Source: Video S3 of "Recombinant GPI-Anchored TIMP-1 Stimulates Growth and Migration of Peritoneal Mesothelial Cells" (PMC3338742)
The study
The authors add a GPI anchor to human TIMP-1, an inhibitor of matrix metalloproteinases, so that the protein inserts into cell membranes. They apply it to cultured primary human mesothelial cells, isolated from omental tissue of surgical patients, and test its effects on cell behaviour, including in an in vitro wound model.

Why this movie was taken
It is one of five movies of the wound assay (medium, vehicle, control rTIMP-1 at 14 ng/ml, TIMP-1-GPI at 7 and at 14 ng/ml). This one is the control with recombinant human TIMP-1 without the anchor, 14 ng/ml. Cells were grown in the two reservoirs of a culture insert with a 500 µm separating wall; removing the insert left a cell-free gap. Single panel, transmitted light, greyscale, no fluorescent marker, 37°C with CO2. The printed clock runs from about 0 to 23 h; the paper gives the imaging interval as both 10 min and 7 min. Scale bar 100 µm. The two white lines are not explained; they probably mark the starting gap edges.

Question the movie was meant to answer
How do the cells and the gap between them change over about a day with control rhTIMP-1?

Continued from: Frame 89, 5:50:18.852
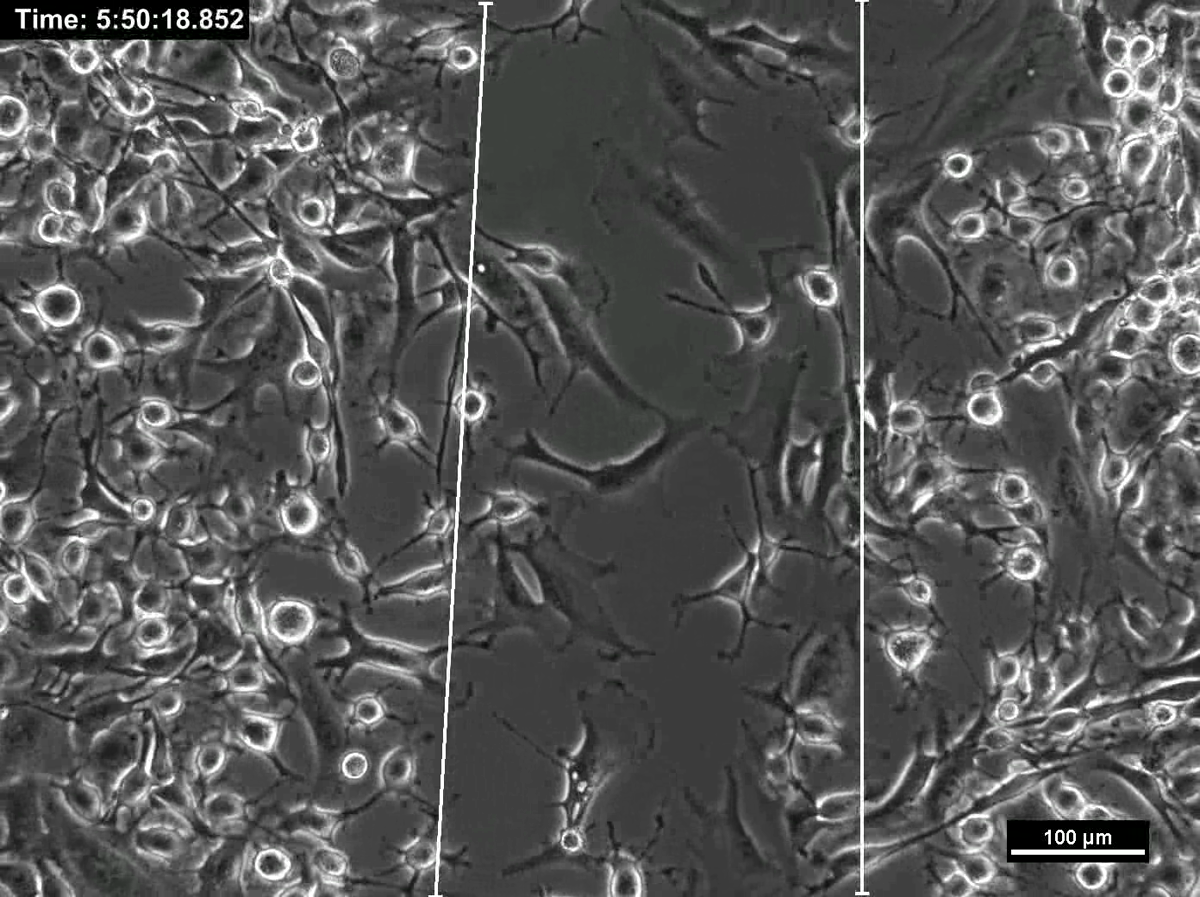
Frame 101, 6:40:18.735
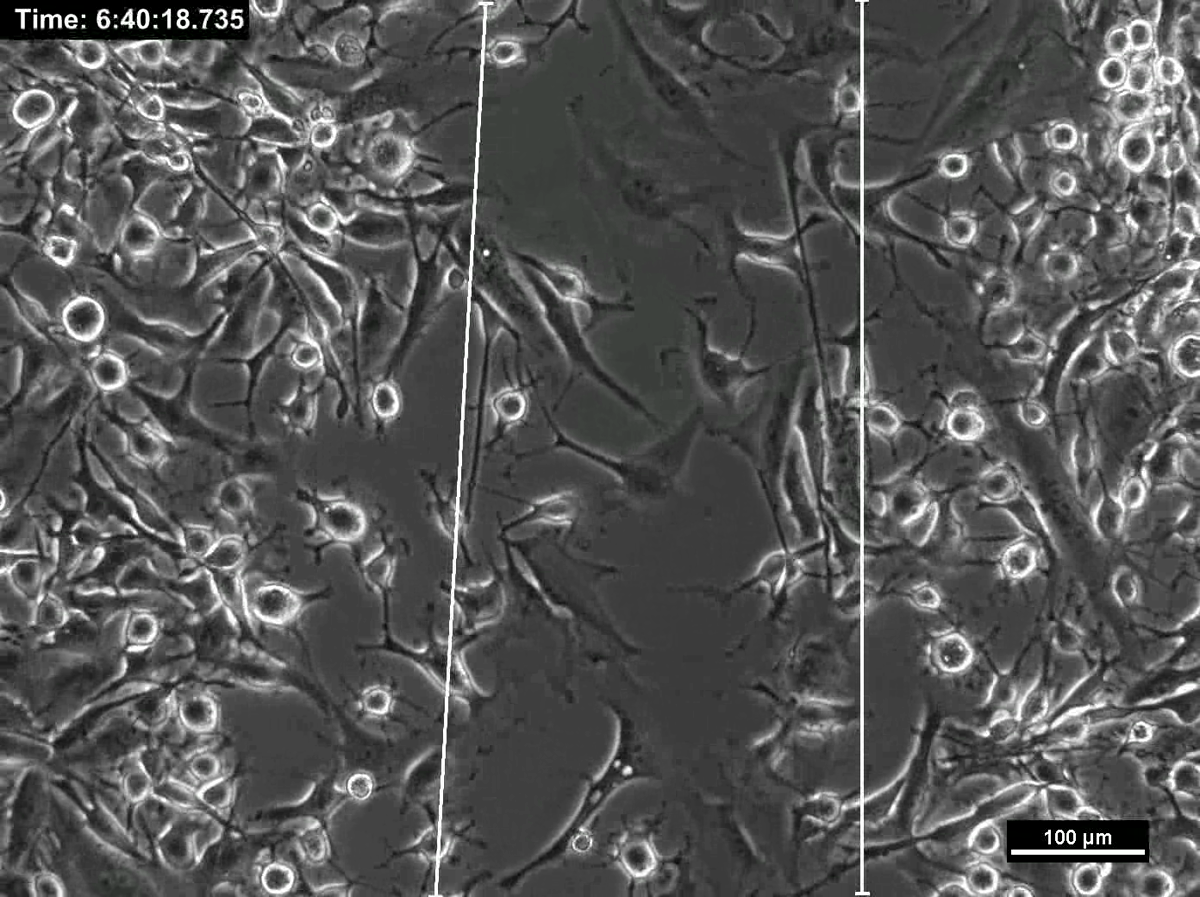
The first bridge across the gap is being kept and reshaped: its crescent-shaped leader draws up its trailing arm and becomes a triangular cell, with a thin tail and a broad front still reaching the opposite flat cell's process. Contact lasting about 50 minutes without visible withdrawal suggests some adhesion, though phase contrast cannot show cadherin. The branched cell turns back about 40 µm and flattens beside this meeting point, making it a small cluster.

Elsewhere progress is uneven. A round cell from the opposite margin enters the gap and spreads by 6:30, while the vesicle-bearing cell loses its veil and becomes a long spindle. The former lone leader retracts further and compacts near its own margin.

Behind the first margin the bare patch widens as a bipolar cell reaches the original edge and a large round cell moves about 35 µm on short arms; its round neighbour now sends a process gapward. With no division evident, gap cells are probably coming from a thinning sheet.

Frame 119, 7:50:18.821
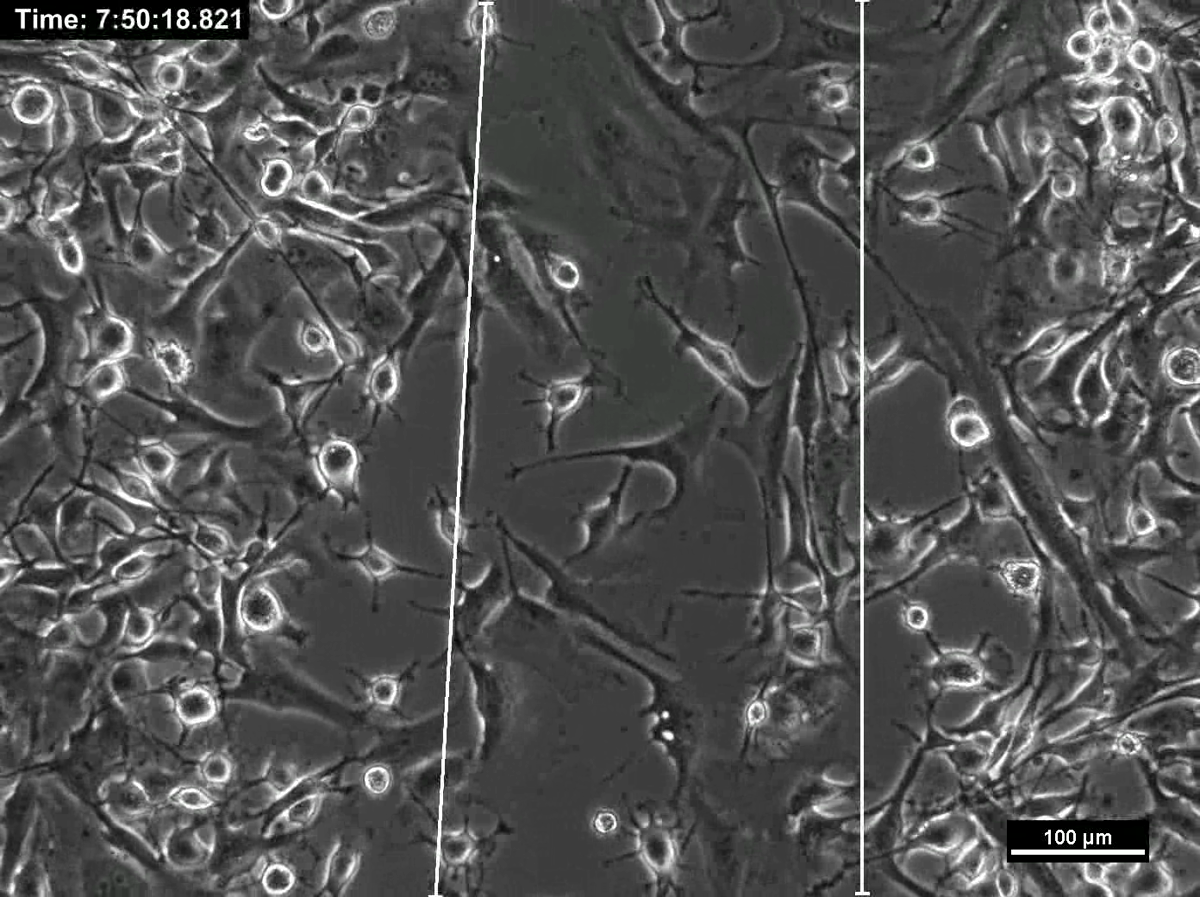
Cells in the gap keep exchanging partners, so the first bridge survives while its makeup changes. Its crescent-turned-triangular cell still reaches the opposite flat cell, but its edges are now deeply concave and one long arm trails, as if it were under tension. The long cell beside it thins to a thread from 7:00 as a cell at its base rounds up, then lets go between 7:30 and 7:40 and recoils about 40 µm, so that contact was transient. Two compact cells move roughly 40 µm in, one up against the bridge.

The vesicle-bearing cell frees its tail by 7:10 and meets an elongating spindle, forming a second small cluster.

Respreading deepens: a large granular cell behind the first margin flattens within about 30 minutes. In the opposite sheet, a broad cell narrows into a long, taut ribbon. By 7:50 one cell in each sheet has a crinkled, bleb-like rim, from cortical contraction or early death. Deep in the first sheet, a cell still flat at 7:00 becomes a smooth, bright sphere by 7:30 and pinches across its middle at 7:50. That is the order expected of mitotic rounding followed by a cleavage furrow.

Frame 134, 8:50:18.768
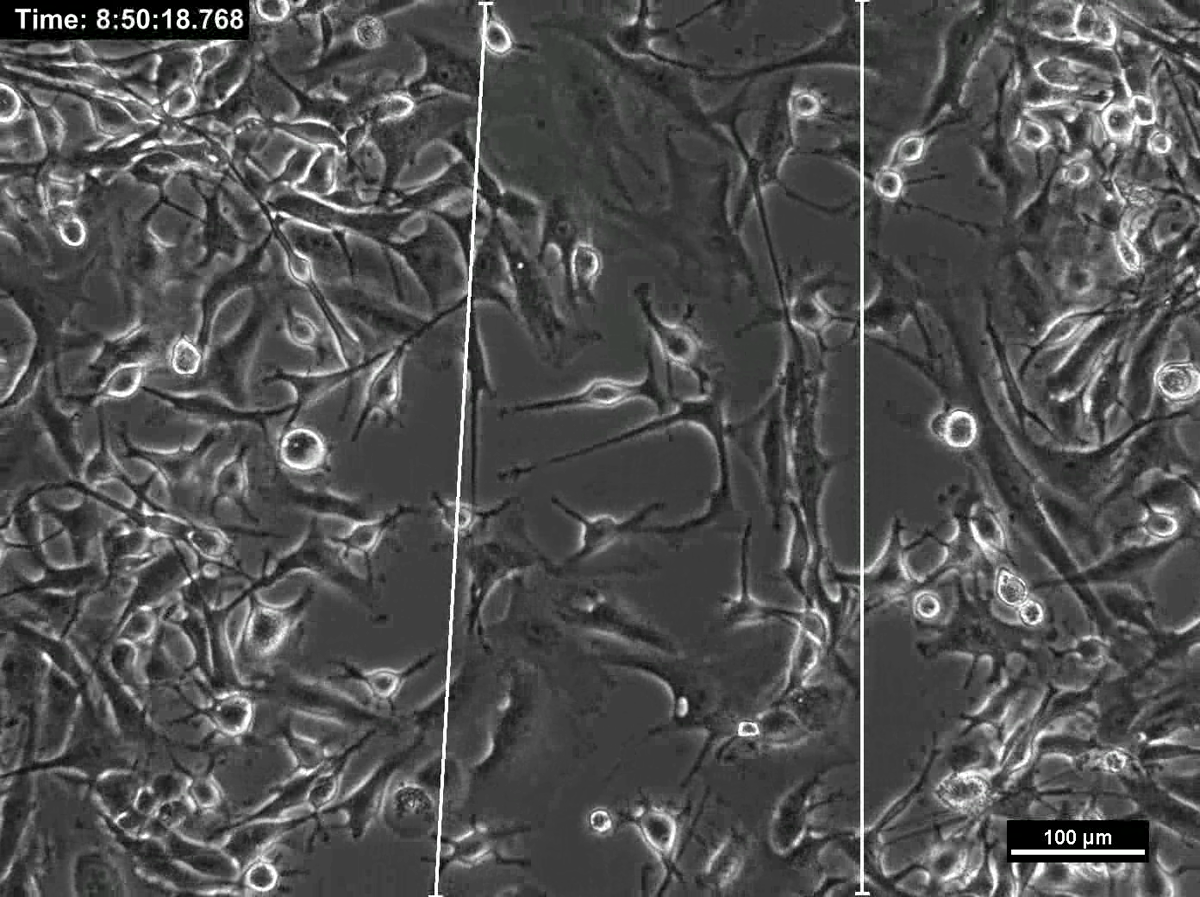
Recovery from contraction now outweighs rounding in several places, and dividing and dying cells can be told from merely contracted ones. The pinched cell in the first sheet separates into two equal spheres at 8:00, and both flatten side by side by 8:40, completing a division. Another small round cell behind the first margin blebs at 8:00, then by 8:30 is a dark, grainy sphere with little halo, as if its membrane had failed: probable apoptosis ending in secondary necrosis.

Behind the opposite margin, an oblong cell extends short arms, then flattens into a many-armed star, mostly between 8:10 and 8:40. The crinkled rim of the cell just above it smooths within the hour, favouring contraction over early death. Farther down that sheet, a cell starts blebbing abruptly at 8:30 and stays granular and rounded, which may be apoptosis, though blebbing can reverse.

In the gap, a compact cell lengthens and moves about 30 µm to join the bridge, whose triangular cell is pulled into an angular, long-armed shape. Above the bridge, broad, very thin cells from the opposite margin now spread most of the way across. Below it, the long spindle shortens and flattens as a thin margin cell creeps about 20 µm inward. Bare areas remain.

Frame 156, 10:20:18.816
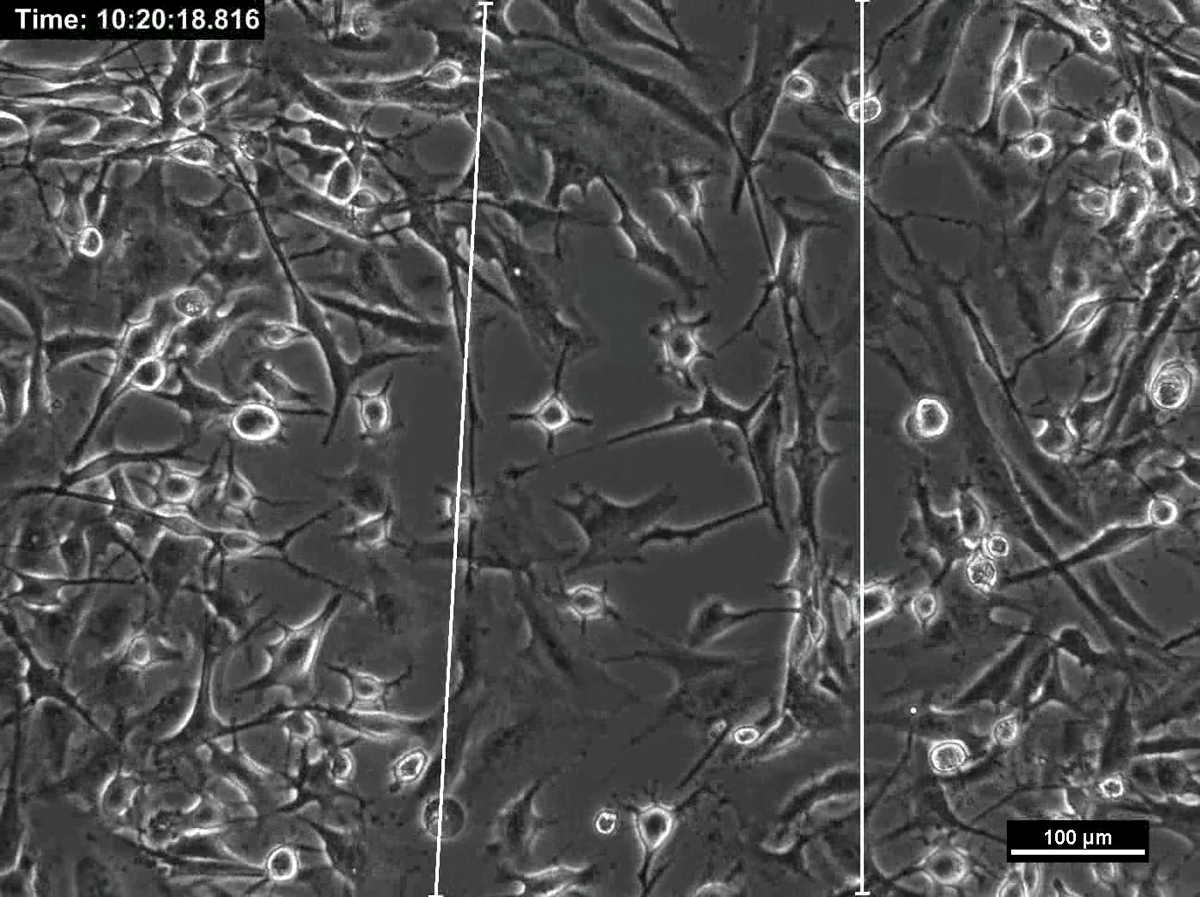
Thin cells from the two margins now overlap above the bridge and almost cover that part of the gap, and others spread below it, while the bridge between them keeps losing partners. A spindle cell on the bridge's first-margin side pulls in by 9:30 and becomes a compact, four-armed star about 40 µm farther back. Another bridge cell rounds onto short arms, while the long-armed angular cell shifts roughly 30 µm against the ribbon-like cells opposite, still trailing its thin arm. Tension is probably carrying it toward its firmest adhesions. Flat cells with neighbours seem to hold ground that stretched single cells cannot.

Rounding leads to different ends. At the first margin a spindle rounds up by 8:50, becomes two equal spheres at 9:10 and flattens by 9:50, a second division. Behind that margin, one granular cell is fully round at 9:20–9:30, stretches by 9:50 and is a single angular spindle at 10:20, so rounding alone is poor evidence of mitosis.

Just below the bridge, one small cell spreads as a neighbour rounds up. The blebbing cell in the opposite sheet remains rounded and granular, which strengthens but does not prove apoptosis. The middle of the gap keeps large openings.

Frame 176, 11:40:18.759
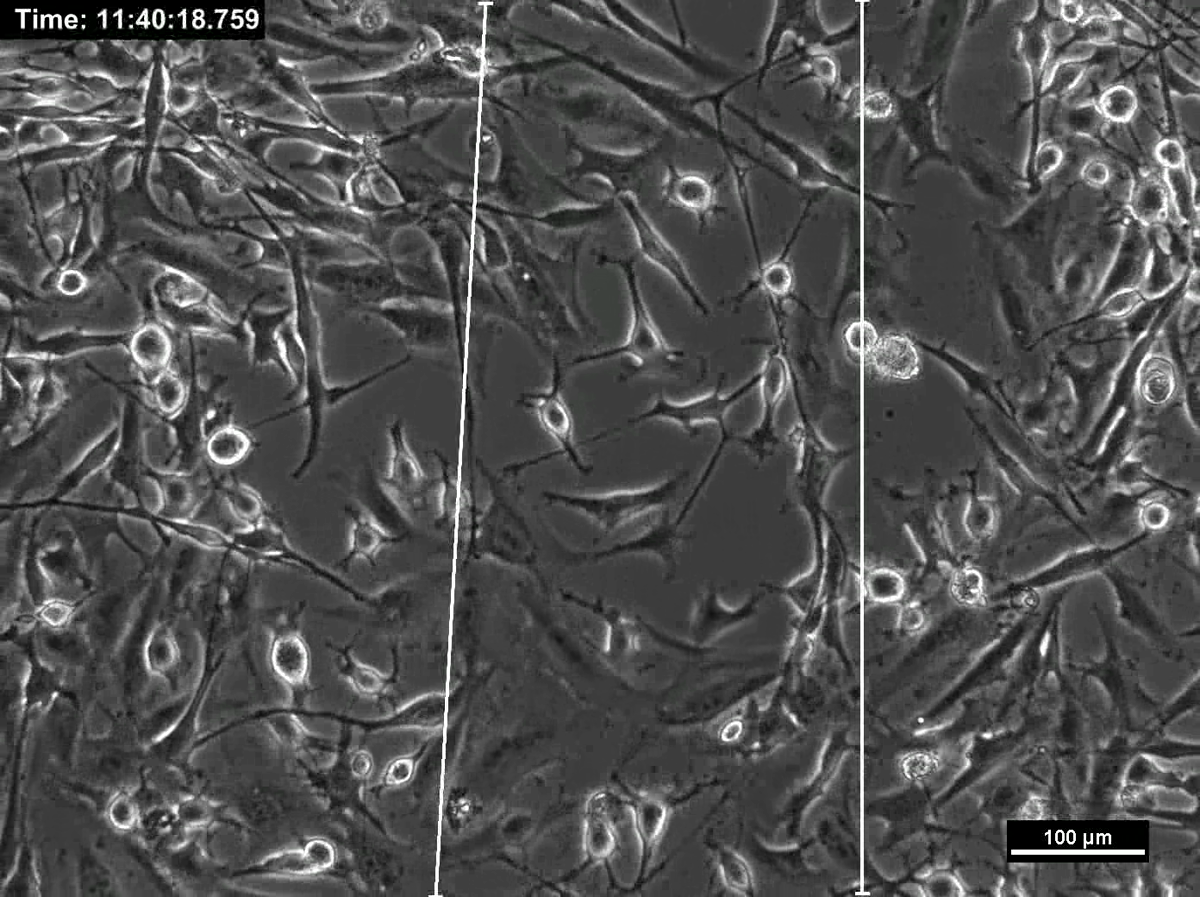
Contraction now opens new ground behind the opposite margin, where a broad, very thin cell collapses. It narrows slowly until 11:10; by 11:20 its area is bare and a large, granular, blebbed body lies near the original edge, probably its remains, though an arriving neighbour is possible. A smooth round cell that sat on or beside it shifts about 60 µm to the same spot, far faster than crawling here, so it was probably dragged by the recoil. Blebs suggest strong cortical contraction or early apoptosis. The neighbouring ribbon-like cells also shorten.

In the gap, the flat cell's long process, tied to the opposite margin at 10:20, lets go between 10:40 and 11:00 and recoils about 70 µm. The angular cell then sends an arm back toward it, so the bridge is rewired. The bridge cell that had rounded onto short arms stretches into a three-armed cell, while the four-armed star stays compact.

Lower in the gap, a small bright body beside the teardrop-shaped cell swells by 11:20 into a grainy, low-halo sphere, probably a dead cell, as a neighbour crawls up against it and elongates. Two cells higher up round. Thin cells still cover much of the gap above and below the bridge, but openings persist around the bridge itself.

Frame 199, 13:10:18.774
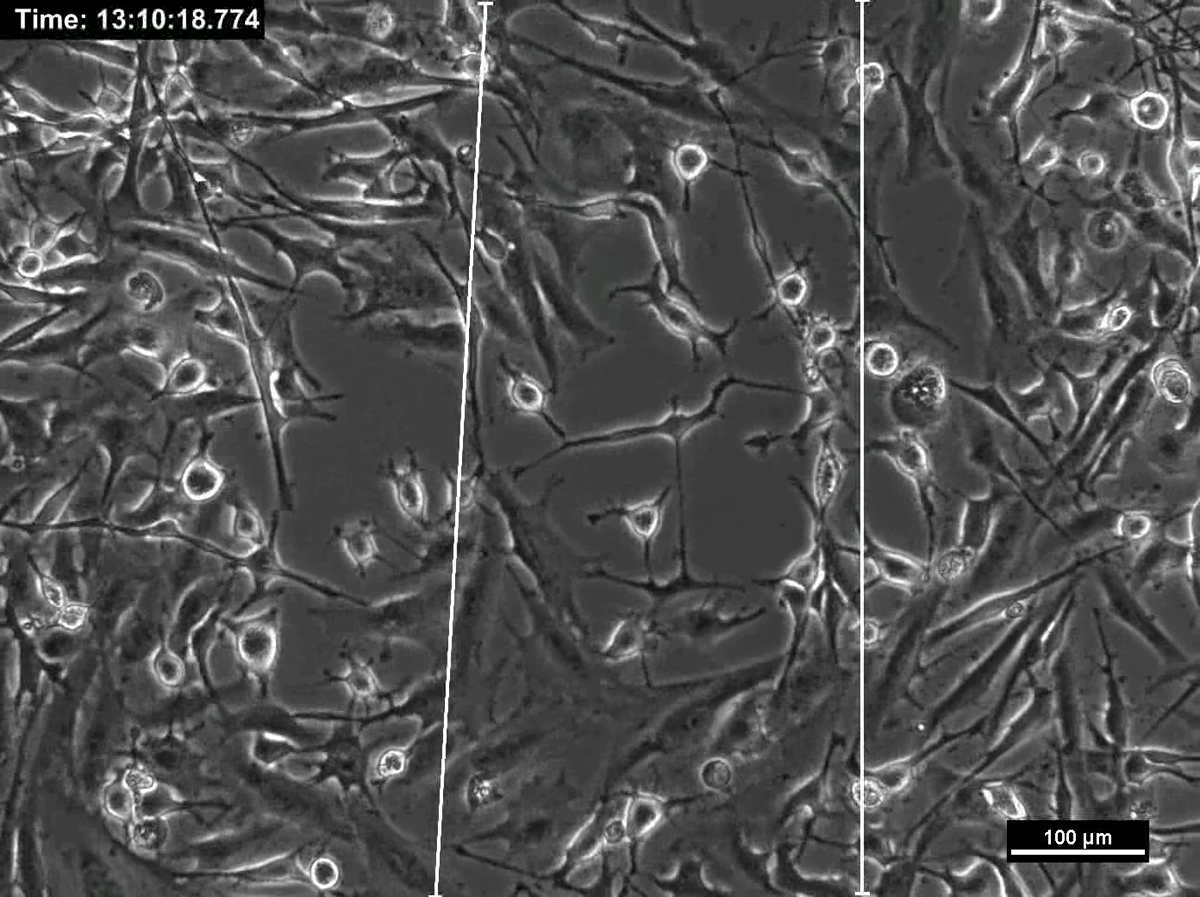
Cell death continues to remove cells even as the gap nears its fullest cover. The large blebbed body near the opposite margin stays bright and crinkled until about 13:00, then at 13:10 is dark and grainy with little halo, as if its membrane had become leaky and its contents diluted. This repeats the course of the cell that blebbed at 8:00 behind the first margin and favours death over reversible contraction, probably apoptosis ending in secondary necrosis, though no viability dye confirms it. A rounded cell higher in that sheet loses its bright rim by about 12:40, and a small bright body low in the gap swells into a dark sphere by 13:10, probably the same process. A spindle cell is meanwhile extending into the patch left by the collapse.

In the gap, the angular bridge cell stretches between 12:10 and 12:40 into a long, taut strand, with one arm at the opposite margin and a thin thread to a cell below. The flat cell under it shrinks into a compact, short-armed body. The three-armed cell moves about 30 µm inward and joins a spindle chain running back to the first margin. Cells thus span the middle as thin cords, while below them broad, thin cells cover the gap almost as a sheet; only about a quarter of it is still bare.

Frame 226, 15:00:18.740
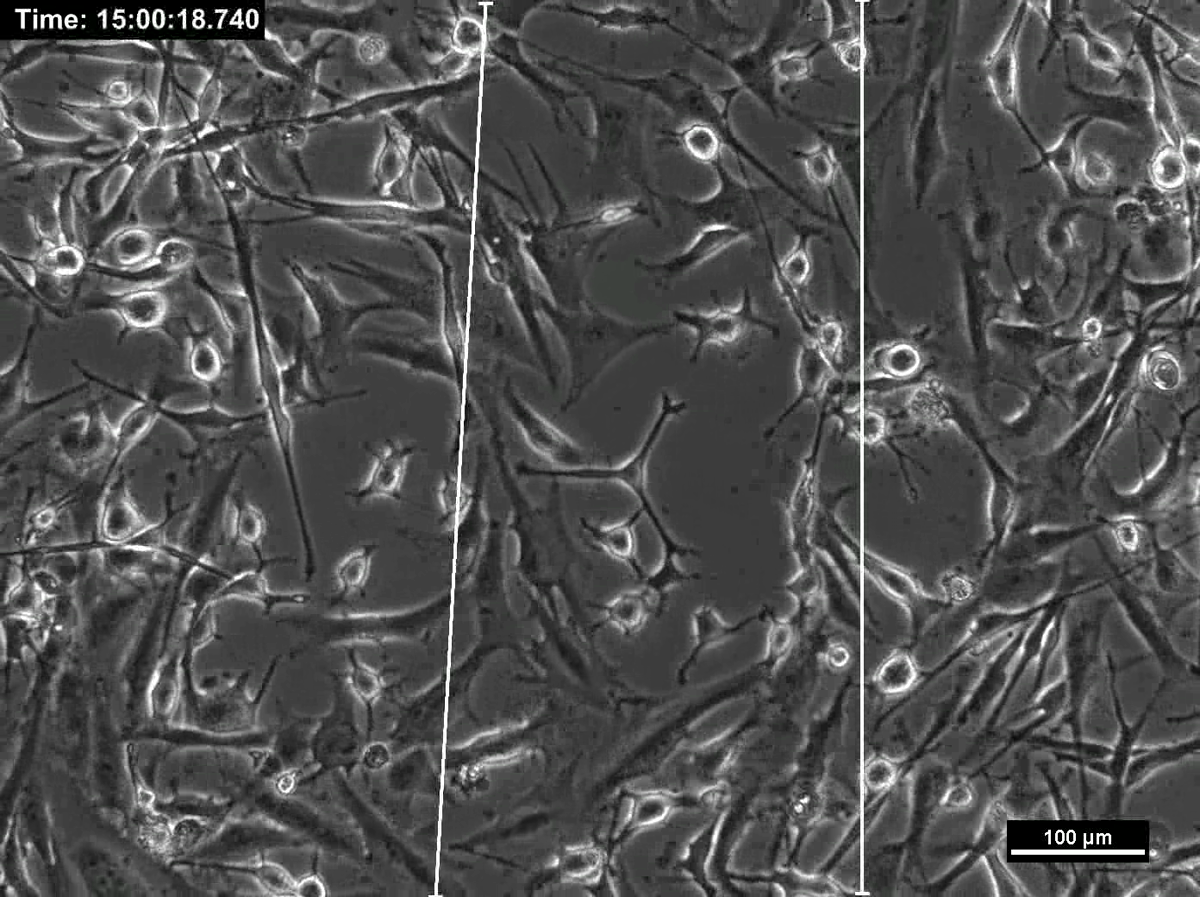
Adhesion at the bridge fails again, so the stretched gap-spanning cell pulls back toward the first margin. Its arm to the opposite cells lets go by about 13:40, and by 15:00 the tip has withdrawn roughly 90 µm, ending in a small fork. The body follows by about 50 µm as its thin thread shortens into a thick arm, leaving a tripod. That fits contractile tension released toward its remaining anchors. The spindle chain above also comes apart, its inner member becoming a separate, many-armed star.

Spreading continues alongside: the small round cell beside the tripod elongates into a spindle along the first margin. Behind that margin, a large round cell flattens between 13:40 and 14:20 without visibly dividing, and a long spindle extends about 50 µm into the bare patch.

Near the opposite margin, the granular body breaks down after 13:20 into a small, grainy residue, strengthening the case for death. A nearby elongated cell appears to round up, with thin fibres left trailing. Losses there offset these gains, and the gap stays open.

